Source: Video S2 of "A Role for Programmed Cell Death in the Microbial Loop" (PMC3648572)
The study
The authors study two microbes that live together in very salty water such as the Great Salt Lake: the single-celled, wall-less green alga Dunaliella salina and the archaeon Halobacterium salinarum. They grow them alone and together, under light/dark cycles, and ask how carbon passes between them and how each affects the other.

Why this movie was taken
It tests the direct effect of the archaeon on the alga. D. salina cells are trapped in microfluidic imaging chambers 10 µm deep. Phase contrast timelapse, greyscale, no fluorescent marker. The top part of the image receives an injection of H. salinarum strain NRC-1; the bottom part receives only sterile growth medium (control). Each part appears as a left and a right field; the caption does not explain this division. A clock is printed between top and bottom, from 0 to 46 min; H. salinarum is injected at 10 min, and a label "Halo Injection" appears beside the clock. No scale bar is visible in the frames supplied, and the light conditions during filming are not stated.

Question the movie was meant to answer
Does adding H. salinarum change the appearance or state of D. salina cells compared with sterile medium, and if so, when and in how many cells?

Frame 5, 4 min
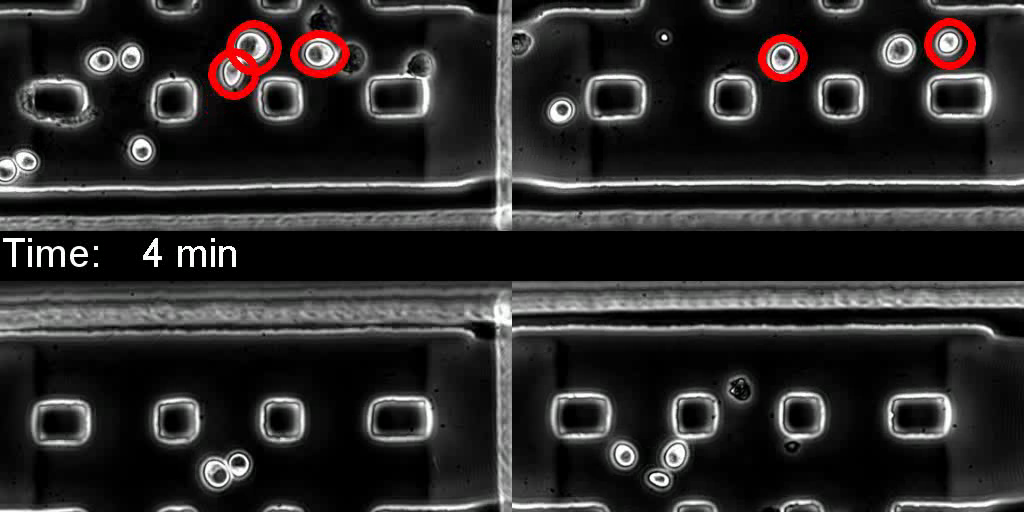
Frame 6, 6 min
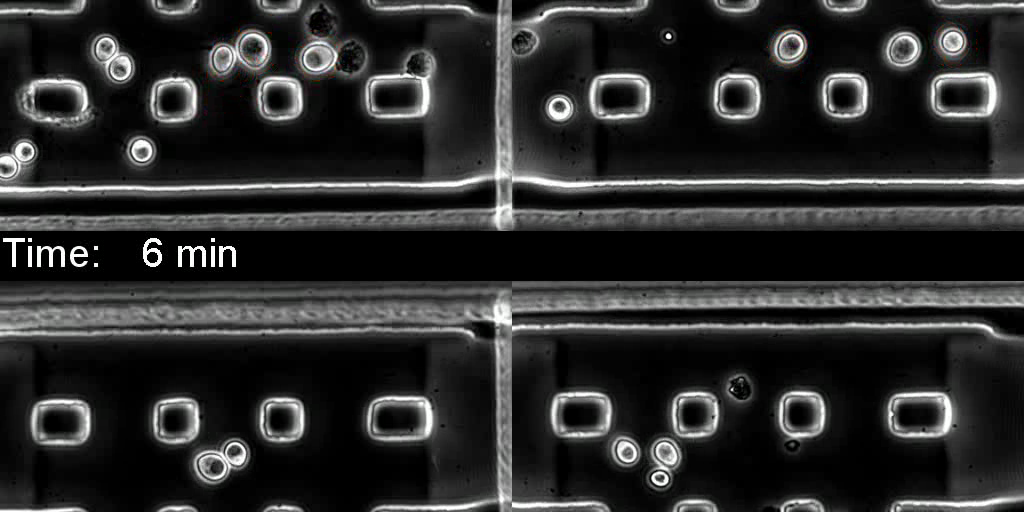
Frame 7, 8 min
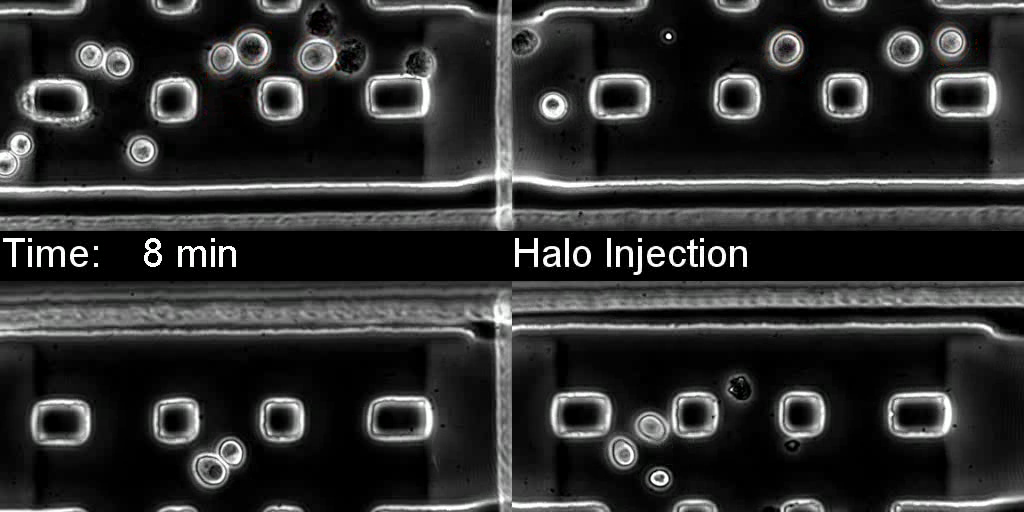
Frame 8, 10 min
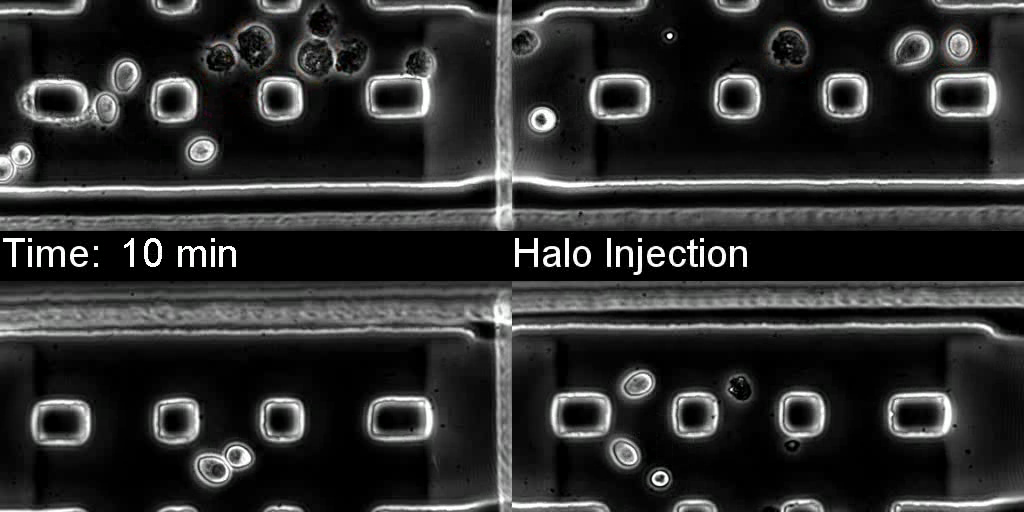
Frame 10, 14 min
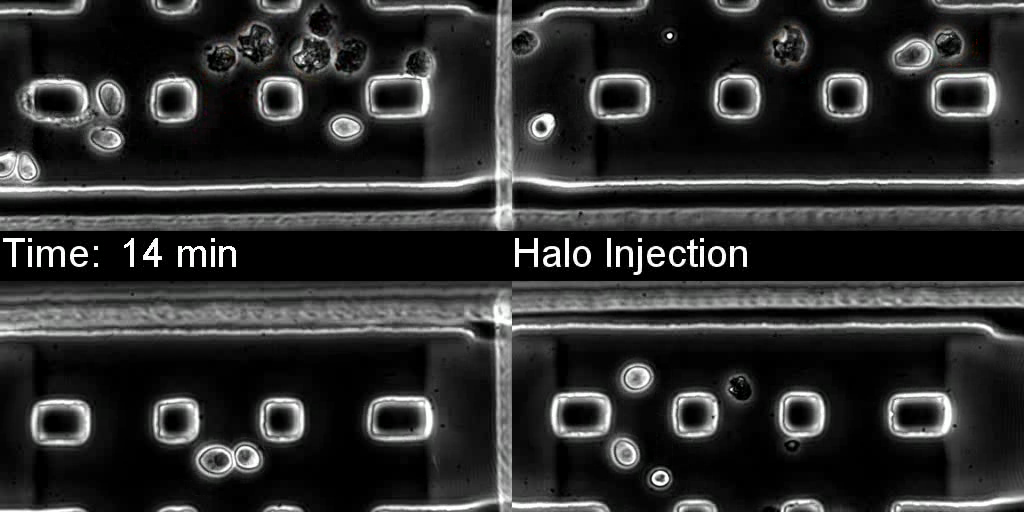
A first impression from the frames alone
A brief, all-or-none burst of algal death at injection, then none for 34 min. Frames: five of twelve treated algae turn from smooth and phase-bright to dark and granular, four between 8 and 10 min and one by 12 min. No control (0/5) does so, and no later death is seen. No half-dead stage is caught among the five. Established: Dunaliella has no rigid wall, so membrane failure can be quick. Inference: this is too fast for archaeal growth, feeding or starvation. A pre-made lytic factor, a salt step or an injection shock acting on a sensitive subset fits better. A difference this size has about a one in eight chance of arising randomly, and the cells may not be independent.

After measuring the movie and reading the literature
Algae swell in both chambers before some die
Five of twelve algae burst around the injection of archaea and none of five controls did, but 7 of 9 measured treated cells and, less cleanly measured, 4 of 5 controls had swollen by 8 to 10 minutes, a change that began before the injection was marked, so the movie alone does not show that the archaea did it.

Dunaliella salina has no rigid wall, so its outline and brightness under phase contrast reflect its water balance. The movie cannot test what this question most needs: salinity and flow are unreported, there is one chamber per arm, and there is no matched salt step, spent medium or killed archaea.

The first reader's counts hold. Five of twelve treated algae die and none of five controls: four between 8 and 10 min, one by 12 min. The difference is compatible with chance (one-sided p=0.128, two-sided 0.245). The authors already report a dying subset and circle these five cells.

The reader missed a prelude. By 8 min, 7 of 9 measured treated cells have an outer contour at least 10% larger than at the start. Four of five controls also enlarge, one of them scored at 10 min because its 8-min contour merges with a pillar, and two touching each other, so these are less exact; the enlargement is visible by eye. Control C5 does not swell, and treated T1 and T6 grow under 10%. Between frames 1 and 4, isolated uncircled cells vary by about 3%, and pillar widths are steady from frame 5. Cleaner inner outlines give 1.23-1.27 times the starting area in three doomed cells, 1.22 in a survivor and 1.12 in a control; survivor T11 gives only 1.04. The change begins between the 4- and 6-min frames, before the label at 8 min and the caption's 10 min. So death is not a direct jump from normal to dead.

A disturbance shared by both chambers, perhaps more dilute medium, would explain this. That cause is inferred. Measurements also go against it: all deaths are in the treated arm, and doomed cells dim to 0.65-0.79 of their brightness against 0.77-0.98 in controls, so the arms may already differ before rupture. Swelling does not separate cells that die from those that live. A lytic factor, a stronger step in one chamber, or weaker cells could each be the second requirement. Treated fields held more corpses at the start, deaths cluster in the upper lane, and I could not date archaeal arrival.

Video S1 shows one cell rupturing within one frame interval with no archaea named in its caption, but it shrank slightly first.

Fig. 4B supports the authors with an archaeal dose series for glycerol loss, but does not address control swelling. Hypotonic leakage is known in a relative. What remains new is small: unreported, early swelling in both arms of one recording, which calls for a matched-medium injection before this movie is read as killing by the archaeon.

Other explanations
1. Archaea, or a lytic factor in the injected culture, kill cells that are swollen already or begin swelling because of it: about 40%. For: 5/12 versus 0/5; deaths at the stated injection; stronger dimming in doomed cells; Fig. 4B glycerol loss with archaeal dose; hemolysin suggested. Against: p=0.13; control swelling; no killed-cell or spent-medium arm. Arrival undecided: dark specks in the right treated field are 1-3 in frames 6-10 and about 8 from frame 11, but the left treated field is flat and compression is heavy.
2. Unequal step between chambers without archaeal action: this is the 40% in the main explanation. For: all five deaths in the upper lane near earlier corpses, post hoc. Against: an upper-lane neighbour, T11, survives.
3. Chance or poorer starting health: about 12%. For: several corpses at time zero in the treated fields, one obvious in the control; p=0.13. Against: five deaths within about 4 min.
4. Programmed death: about 5%. No marker here; no slow shrinkage seen before rupture.
5. Imaging light or heat: about 3%. No later deaths seen, both arms lit alike (inference).

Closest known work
Nearest: PMC3648572 (opened), the same movie; it reports death of a subset and attributes it to the archaeon. Left as new: only the unreported swelling before the label, in both arms. 
PMC4297879 (opened, passages): hypotonic drift makes Dunaliella viridis release lipid particles out of proportion to lysis; same genus and related stress, but days-long culture drift, no single-cell course, no archaea. 
PMC8624086 (opened, passages): large D. salina cells are disrupted faster by n-decane; a sensitive subset, but a different stress. 
PMC3237467 (opened, passages): calcium rises in D. salina on osmotic shock; no swelling or lysis counts in the passages read. 
Searches at checks (titles and abstracts) showed no other paper on Halobacterium killing Dunaliella.

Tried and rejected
Filling bright contours filled whole chambers, replaced. Watershed inner outlines failed in dim cells; ray tracing fails or distorts for touching cells (T3, T6, T7, C1, C2, C4), so my earlier headline that a control swelled more than doomed cells (C1, 1.36) is withdrawn. Ellipse fits to unobstructed rim arcs would give a cleaner count; not run. Nearest-neighbour tracks merge after frame 8, so a treated-only late re-shrinkage (T8 641, 879, then 661 by overlay) is not claimed. Speck counts for archaeal arrival are undecided. 'All-or-none' rejected as worded. Three treated edge cells not measured.

